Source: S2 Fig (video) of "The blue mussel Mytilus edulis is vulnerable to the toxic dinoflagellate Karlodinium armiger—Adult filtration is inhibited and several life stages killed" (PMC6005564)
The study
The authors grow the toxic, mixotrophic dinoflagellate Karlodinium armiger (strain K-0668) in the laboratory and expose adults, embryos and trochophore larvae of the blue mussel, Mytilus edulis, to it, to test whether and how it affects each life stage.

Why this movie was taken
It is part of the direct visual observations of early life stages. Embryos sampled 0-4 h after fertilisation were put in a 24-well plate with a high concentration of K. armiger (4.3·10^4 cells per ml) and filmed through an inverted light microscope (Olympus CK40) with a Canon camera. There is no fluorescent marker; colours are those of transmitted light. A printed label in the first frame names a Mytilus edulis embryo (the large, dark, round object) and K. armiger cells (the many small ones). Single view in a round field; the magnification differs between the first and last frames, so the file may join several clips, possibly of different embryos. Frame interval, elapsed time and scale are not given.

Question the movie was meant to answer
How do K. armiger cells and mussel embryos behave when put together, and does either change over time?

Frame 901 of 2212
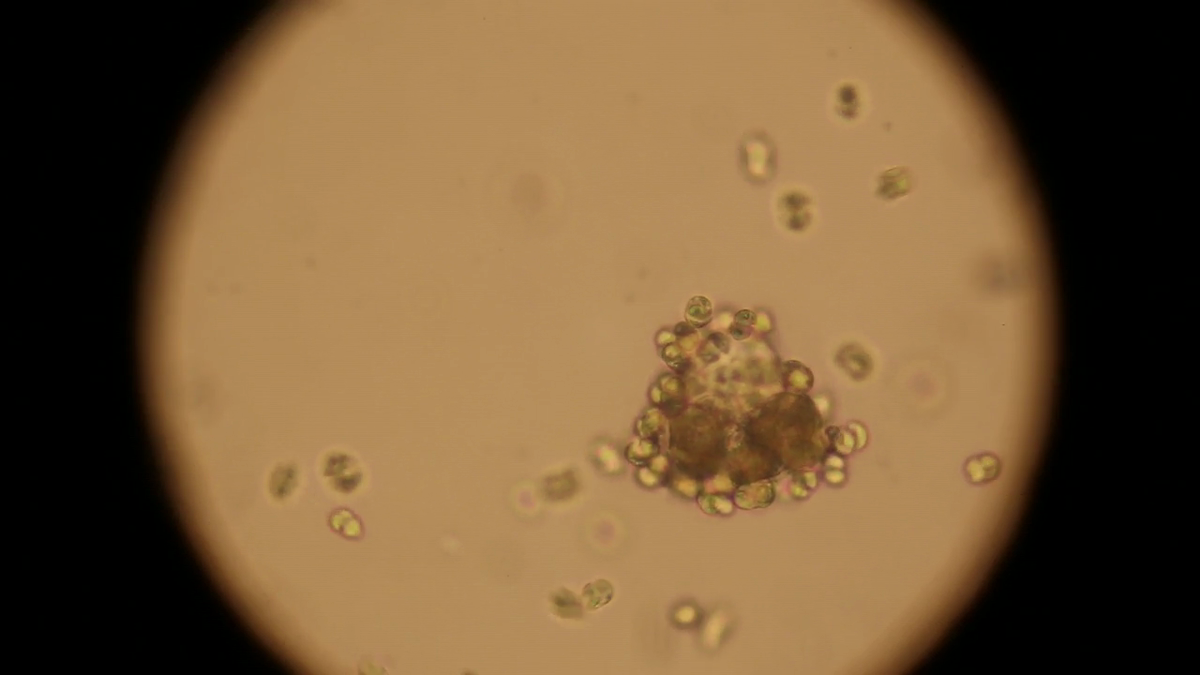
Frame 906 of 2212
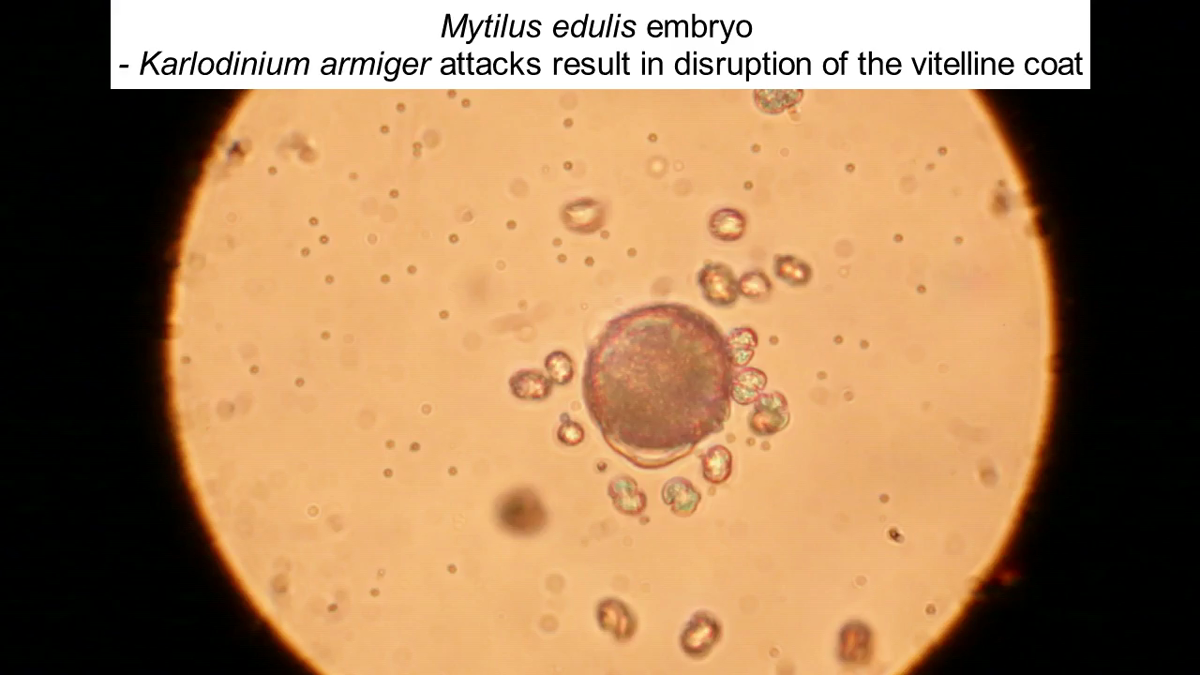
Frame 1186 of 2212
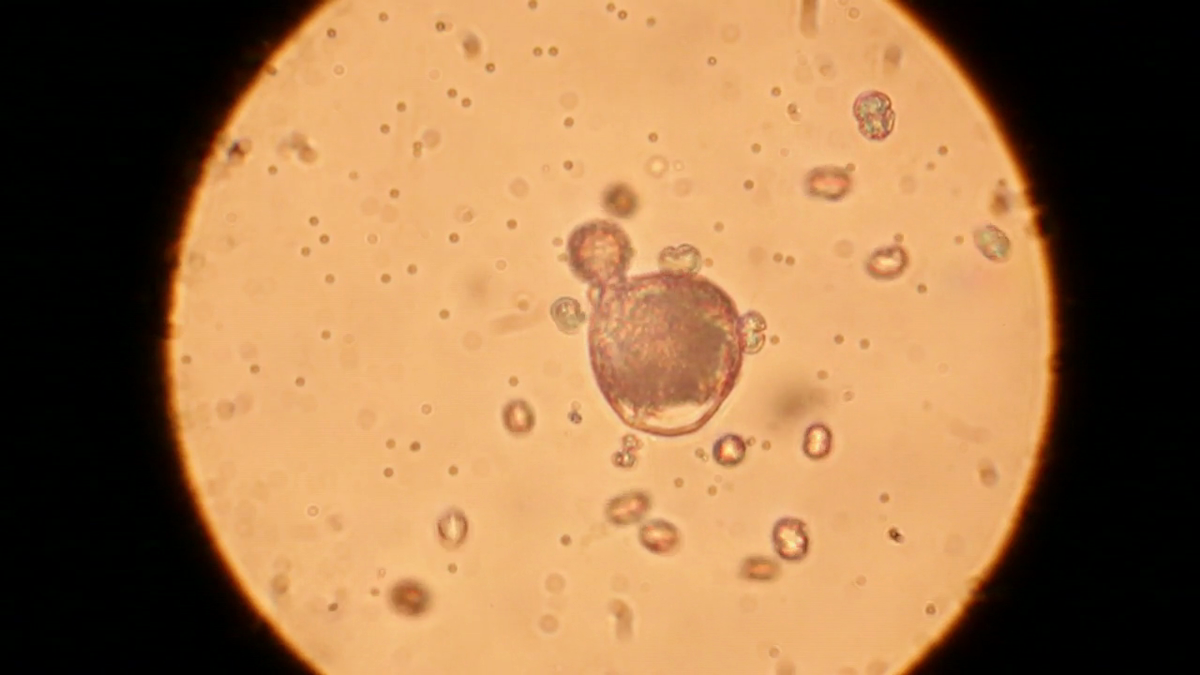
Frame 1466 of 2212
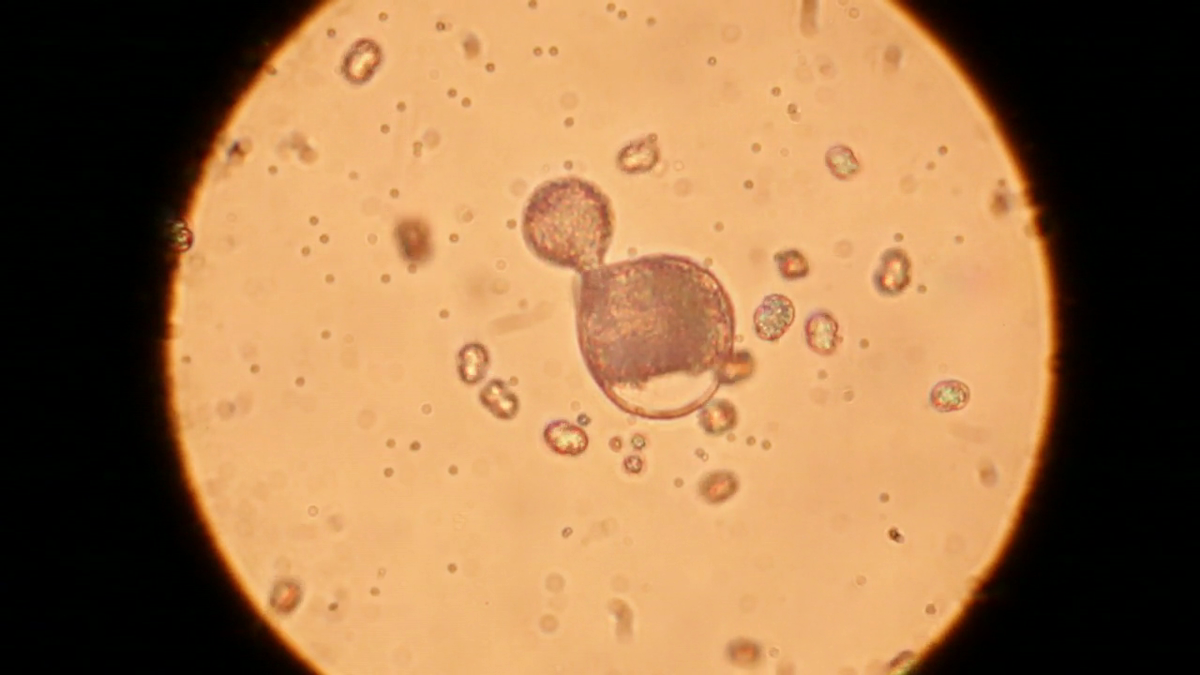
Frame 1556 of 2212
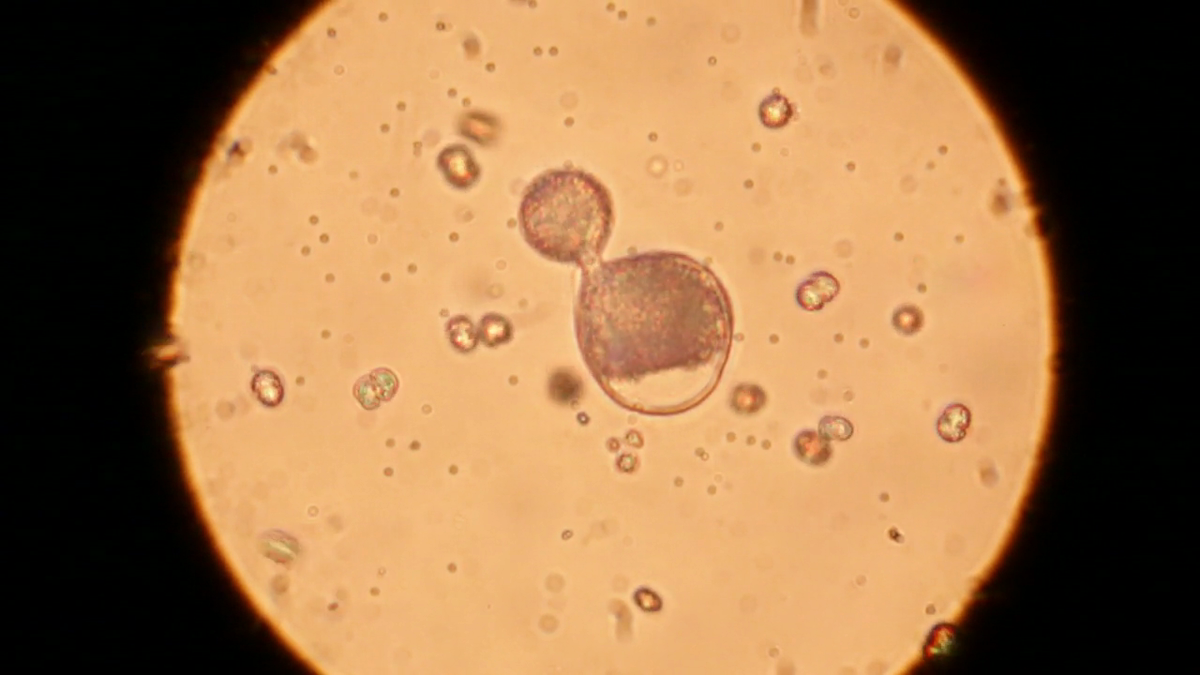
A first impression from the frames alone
Embryo contents herniate through a narrow opening with no alga visible at the site when it starts, and extrusion continues after most algae leave. Seen: the outline is round at 948. A small corner appears near 1005, becomes a finger and then a necked bleb (1137-1186), and grows to about three-fifths of the embryo's width by 1466. No K. armiger cell is seen touching the spot at onset. One alga sits for a long time on a different flank, and by 1263-1466 almost none touches the embryo. Inference: the coat fails locally, and the embryo or osmotic pressure then drives extrusion without further pulling. Earlier contact, toxin weakening the coat, or an unrelated developmental fault could set the site. The printed label attributes the disruption to attacks, which this clip does not itself show.

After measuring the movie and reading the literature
Attacked mussel embryo leaks through an existing gap
In the one mussel embryo filmed while it leaked, the contents came out where the egg coat already stood off the embryo when the clip began, with no alga visible there at the start, and more slowly kept coming after most algae had left; what made the gap was not filmed.

A mussel embryo in its coat lies among swimming Karlodinium armiger. A corner on its upper-left flank becomes a finger, then a necked bleb 0.57 of the coat's diameter. This is 1 of 1 embryo whose leak is filmed from the start; clip 5 shows only the end state. Three tests the cause needs cannot be run here: untreated embryos, filming before frame 905, and focal stacks.

The reader's description holds with a correction. From the first frame, the coat already stands off a flattened piece of the surface, leaving a clear wedge, and the contents emerge there. Whatever chose the site happened before filming.

A map of dark objects outside the coat is empty over the site in 26 of 26 sampled frames from 905 to 1005; algae arrive at about 1013-1017. Yet the clear gap on the opposite side starts to widen at 977-1001, while contents fill the wedge. Three other flanks show no such change. Movement therefore starts before visible contact. Against a contact-free account, several algae cross the corner at 1013-1037, before a neck exists, and a fine feeding tube or out-of-focus alga could be missed.

Extrusion continues as algae leave: occupied arc falls from 0.31 to 0.05, and 31-42% of the final bleb emerges after frame 1289. It also slows, so algae may affect the rate.

Coat radius is steady at 82.3 +/- 0.26 px from 1065, so a shrinking coat is not squeezing the contents out. The final gap (0.158-0.165 of coat volume) is close to the bleb (0.147-0.181), but the gap grows only 0.78-0.83 as fast as the bleb at three of four thresholds, and estimated contents drift up by 2-6%. Large swelling of the embryo is disfavoured; slight swelling is not excluded. Fluid entering under the coat and contraction of the embryo both remain untested.

The paper says attached cells often disrupt the coat and release contents, and Fig 3C shows the clip 5 end state. It gives no onset, site or time course that I found. This clip neither shows nor refutes that an attack made the gap. Dose-dependent loss of embryos makes an earlier attack plausible; 55% of control embryos becoming larvae leaves room for a faulty embryo. The event is reported; its timing relative to contact is an unreported detail of a familiar kind of egg damage, from one embryo.

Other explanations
The rivals concern different steps (cause of the gap, drive), so their probabilities need not add to one.

1. Earlier alga attack made the gap (authors' reading, 0.5; compatible with the explanation). For: many algae near the embryo at 905; Fig 3A; text. Against: 0 attachments at the site filmed before onset. Missing test: film from first contact.

2. Toxin weakening, breach at the weakest point (0.2). For: related karlotoxins form pores in sterol membranes; authors think karmitoxin likely but unproven. Against: a coat is not a sterol membrane (inference); no large swelling. Missing test: cell-free filtrate.

3. Handling damage or a faulty embryo (0.25). For: only 55% of control embryos became trochophores; no filmed control. Against: embryo loss rises with alga dose, and total control counts stay flat to 28.5 h, though neither speaks to this embryo. Missing test: untreated embryos.

4. Unseen alga or feeding tube at the site at onset (0.15). For: one plane; an alga about 45 deg away until about 1030. Against: map empty at the site in 26 of 26 frames and blurred algae are visible elsewhere. Missing test: focal stacks.

5. Algae pull the contents out (0.05). Against: only brief contacts with the bleb. For: rate and contact fall together.

6. Focus or segmentation artefact (0.03). Against: the gap is flat while sharpness rises 905-969, and control flanks do not change.

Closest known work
Nearest opened: PMC6005564 (source). Same: coat disruption with release of contents in this movie. Different: attributes it to attached cells, with no time course or mechanics. Left as new, from one embryo: the coat already stands off at the site; movement begins with no alga visible there; extrusion continues at low contact inside a coat that does not shrink.

PMC10996815 (opened, passages): karlotoxins of K. veneficum form large pores in sterol membranes; no embryos or coats.
PMC5618417 (opened, passages): measures karmitoxin in K. armiger cultures; no embryos.
PMC4690382 (opened, passages): vitelline envelope confines dividing eggs; no leak in the passages read.
PMC9143080 (abstract only): other toxic algae, lysates and toxins on oyster larvae.
Stoecker et al. on oyster embryos and the earlier report of K. armiger attacking metazoans are cited by the source but were not found in the searches and not read, so they could contain similar observations. Leak through a hole in an egg envelope is a familiar kind of damage (established knowledge, untested); no bivalve-alga time course was found.

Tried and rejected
First segmentation gave no output and was rewritten. Automatic bleb values before about 1097 pick up free algae and are discarded. Early coat radius (79.3 rising to about 82 by 1065) is biased by the wedge, so steadiness is claimed only from 1065. The contact map's bottom band (about 240-290 deg) is partly coat-fit error, so early occupied-arc values are upper estimates and their fall is overstated. Exact one-for-one exchange, stated in my first draft, is withdrawn: slope 0.78-0.83 at three thresholds, 0.22 at the strictest; the lowest gap threshold also failed at 1353-1481. "About 40% after 1289" is widened to 31-42%. Rate against contact is not decisive, since both decline. No frame rate or scale bar, so no real units.

